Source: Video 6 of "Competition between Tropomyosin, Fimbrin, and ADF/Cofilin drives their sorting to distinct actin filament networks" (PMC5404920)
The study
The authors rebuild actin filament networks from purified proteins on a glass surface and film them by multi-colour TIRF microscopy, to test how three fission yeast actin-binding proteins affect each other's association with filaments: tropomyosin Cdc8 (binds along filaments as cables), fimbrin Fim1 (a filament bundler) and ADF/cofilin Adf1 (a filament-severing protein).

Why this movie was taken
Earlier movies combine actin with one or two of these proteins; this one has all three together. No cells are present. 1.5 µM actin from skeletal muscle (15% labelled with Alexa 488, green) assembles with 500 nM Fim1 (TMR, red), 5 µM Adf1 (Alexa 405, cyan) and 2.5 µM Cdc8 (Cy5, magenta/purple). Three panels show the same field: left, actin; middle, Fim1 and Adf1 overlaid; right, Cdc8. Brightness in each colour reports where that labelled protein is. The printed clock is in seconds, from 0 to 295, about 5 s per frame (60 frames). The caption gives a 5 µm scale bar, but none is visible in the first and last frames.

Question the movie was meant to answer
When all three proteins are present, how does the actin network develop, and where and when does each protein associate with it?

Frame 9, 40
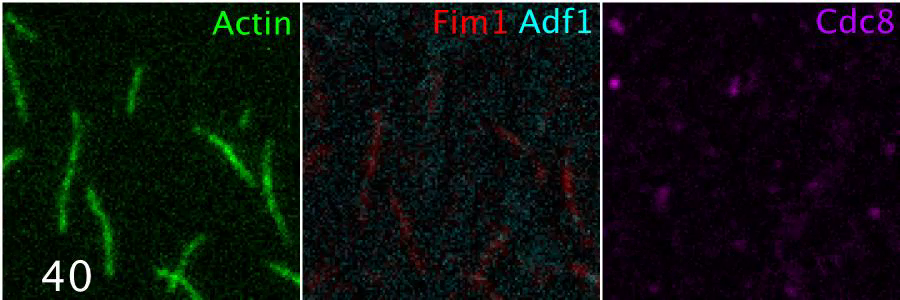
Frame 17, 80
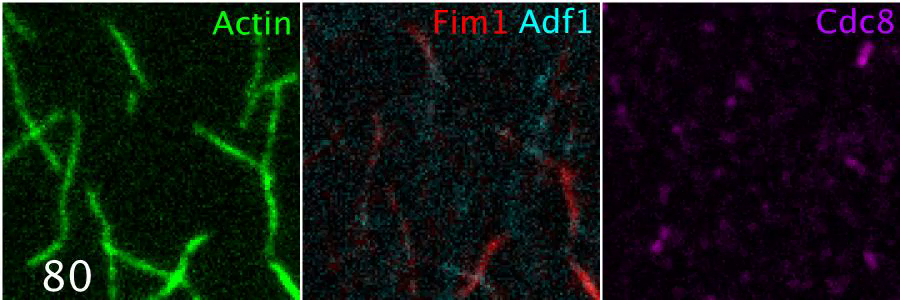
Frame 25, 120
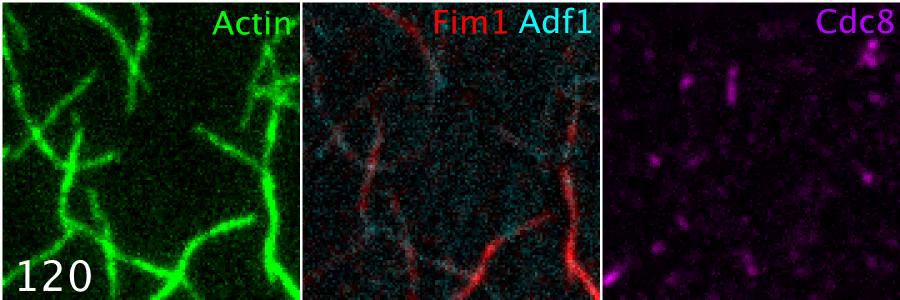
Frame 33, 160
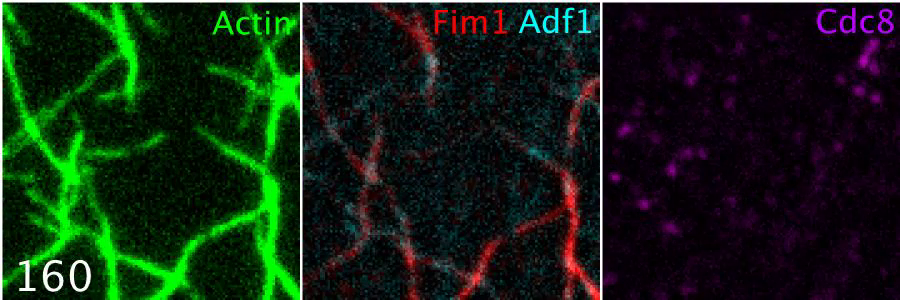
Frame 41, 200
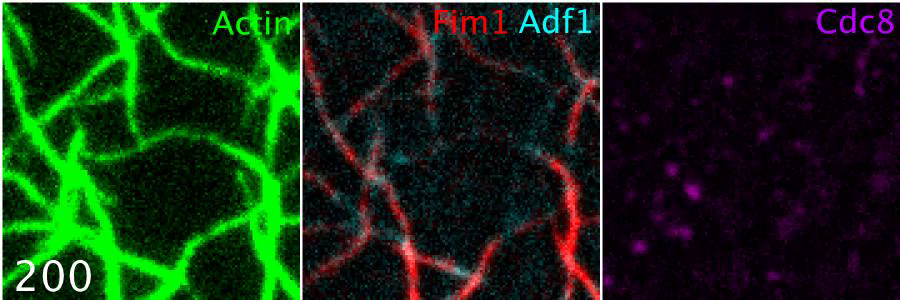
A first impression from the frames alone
Two arrested Cdc8 segments disappear almost together as their host filaments converge. Seen: one Cdc8 segment sits on the lower part of the upper filament from about 90 s and keeps nearly the same place and length until 130-135 s. A second appears behind the tip of the approaching thin filament at about 120-130 s. Both fade at about 140 s and are almost gone by 150 s, as the filaments draw together and Fim1 and Adf1 appear on the upper filament. Known: Cdc8 loads cooperatively end to end, so a stable seed would be expected to spread. Inference: segment growth may be blocked at both ends, by Fim1 on one side and Adf1 on the other, and filament pairing may trigger rapid loss of the whole segment. Two losses so close in time suggest a contact-dependent switch rather than gradual competition. Each is a single event.

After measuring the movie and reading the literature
Tropomyosin patch lost as one filament gets bundled
On one actin filament a tropomyosin patch disappears bit by bit as a second filament zips alongside, an event the paper itself shows; a second patch said to vanish with it fades, flares up once more and goes later.

Two points go against the finding as written. The two tropomyosin (Cdc8) patches do not disappear together: the second fades by frame 31, returns at frame 32 to 75% of its peak on the same filament, and goes by frame 35. And Cdc8 signal elsewhere falls by 41% between frames 27 and 29, then recovers, so the shared dip is partly field-wide.

The loss of the upper patch is real, on one filament. A gap opens in that filament near frame 17, and Cdc8 then covers the stretch between the crossing and the filament's free end. Its lower limit is the end of the actin, so no cofilin block below is needed (that it had run out of filament is inference). From frame 28 a second filament zips along it. In six bins along this one filament, actin reaches its half-rise at frames 29, 29, 30, 29, 34 and 35, and Cdc8 its half-loss at 30, 31, 30, 29, 34 and 35. This holds over nine analysis settings, apart from one bin in one of them. The patch is lost piece by piece over about 30 s.

What causes the loss is not shown by this movie. Fimbrin (Fim1) rises over the same frames but comes after Cdc8 half-loss in 2 of 6 bins, and cofilin (Adf1) comes before it in 5 of 6, in a weak signal. Across the field, 17 of 26 lost Cdc8 tracks saw a clear local actin rise, against 53% at matched control pixels. So the link to bundling stands for this filament and is not established for the others. Single Cdc8 molecules stay only about 14 s, and turnover may explain many losses.

Support for fimbrin comes from elsewhere. In Video 3, without cofilin, Cdc8 is lost at 17 of 17 positions along one bundling filament, with fimbrin first at 13 of 17; a lone filament keeps its cable, dimming 34%. Figure 5 reports lower Cdc8 on bundles over many measurements.

The paper already reports this event. Figure 8D is the same filament on its side, and the text says Cdc8 was displaced by Fim1 as bundles took it in. It also says direct displacement by Adf1 was not seen. A 2019 paper repeats fimbrin displacement of Cdc8. What is left is the rebound of one patch, which wobble, exchange or new binding could each produce. The decisive tests, dropping Fim1 or Adf1 and using raw channels, cannot be run here.

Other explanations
(1) Adf1 displaces Cdc8 or contributes (about 15%). For: Adf1 half-rise precedes Cdc8 loss in 5 of 6 bins; Fig 6F shows Cdc8 dissociating after Adf1 binds without Fim1. Against: Adf1 was already up for 4-8 frames in several bins before loss, weak signal; authors state no direct Adf1 displacement in this mixture. (2) Ordinary Cdc8 turnover or fluctuation (about 10%): single-molecule residence time 13.7 s (Fig 4 supplement 1), 9 of 26 tracks lost without a 1.3-fold actin rise. Against: the loss follows the zipping front on this filament. (3) Focus or illumination as sole cause (under 5%): a -41% dip elsewhere at f27-29, but it recovers while the upper segment goes on to zero. (4) Contact switch dropping both whole segments (under 5%): stepwise loss, and the second segment rebounds after its tip reached the bundle at about f30-31. For the second segment, filament wobble, exchange of short cables and a new binding event cannot be told apart.

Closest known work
PMC5404920 (source; opened): same event on the same filament, same explanation. PMC6557641 (opened): Fim1 but not alpha-actinin Ain1 displaces Cdc8 from bundles, cooperatively; same mechanism, different mixture. Left as new: only the dimming and brief return of the second segment, one noisy event. PMC6287813 (not opened, abstract opening): tropomyosin binding and release on single filaments without a bundler. PMC12399007 (not opened): tropomyosin isoforms and fascin.

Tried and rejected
Whole-segment simultaneous loss (rejected by six bins and nine settings). Joint loss of both segments (rejected: rebound at f32). "Blocked by Adf1 below" (lower end is the filament end). Fim1-first order in this movie (not shown). Loss linked to actin rise across the field (17 of 26 against 53% control, not shown). Duplicate frames or median shift (none). A first Video 3 trace was unreliable where it crossed the lone filament and its output was cut off; redone from x = 100 on. My first draft said Adf1 barely rises in rows 98-112; that was wrong for rows 106-112 and is corrected. My first draft also called the match with Fim1 support for its causing the loss; the order does not show that.

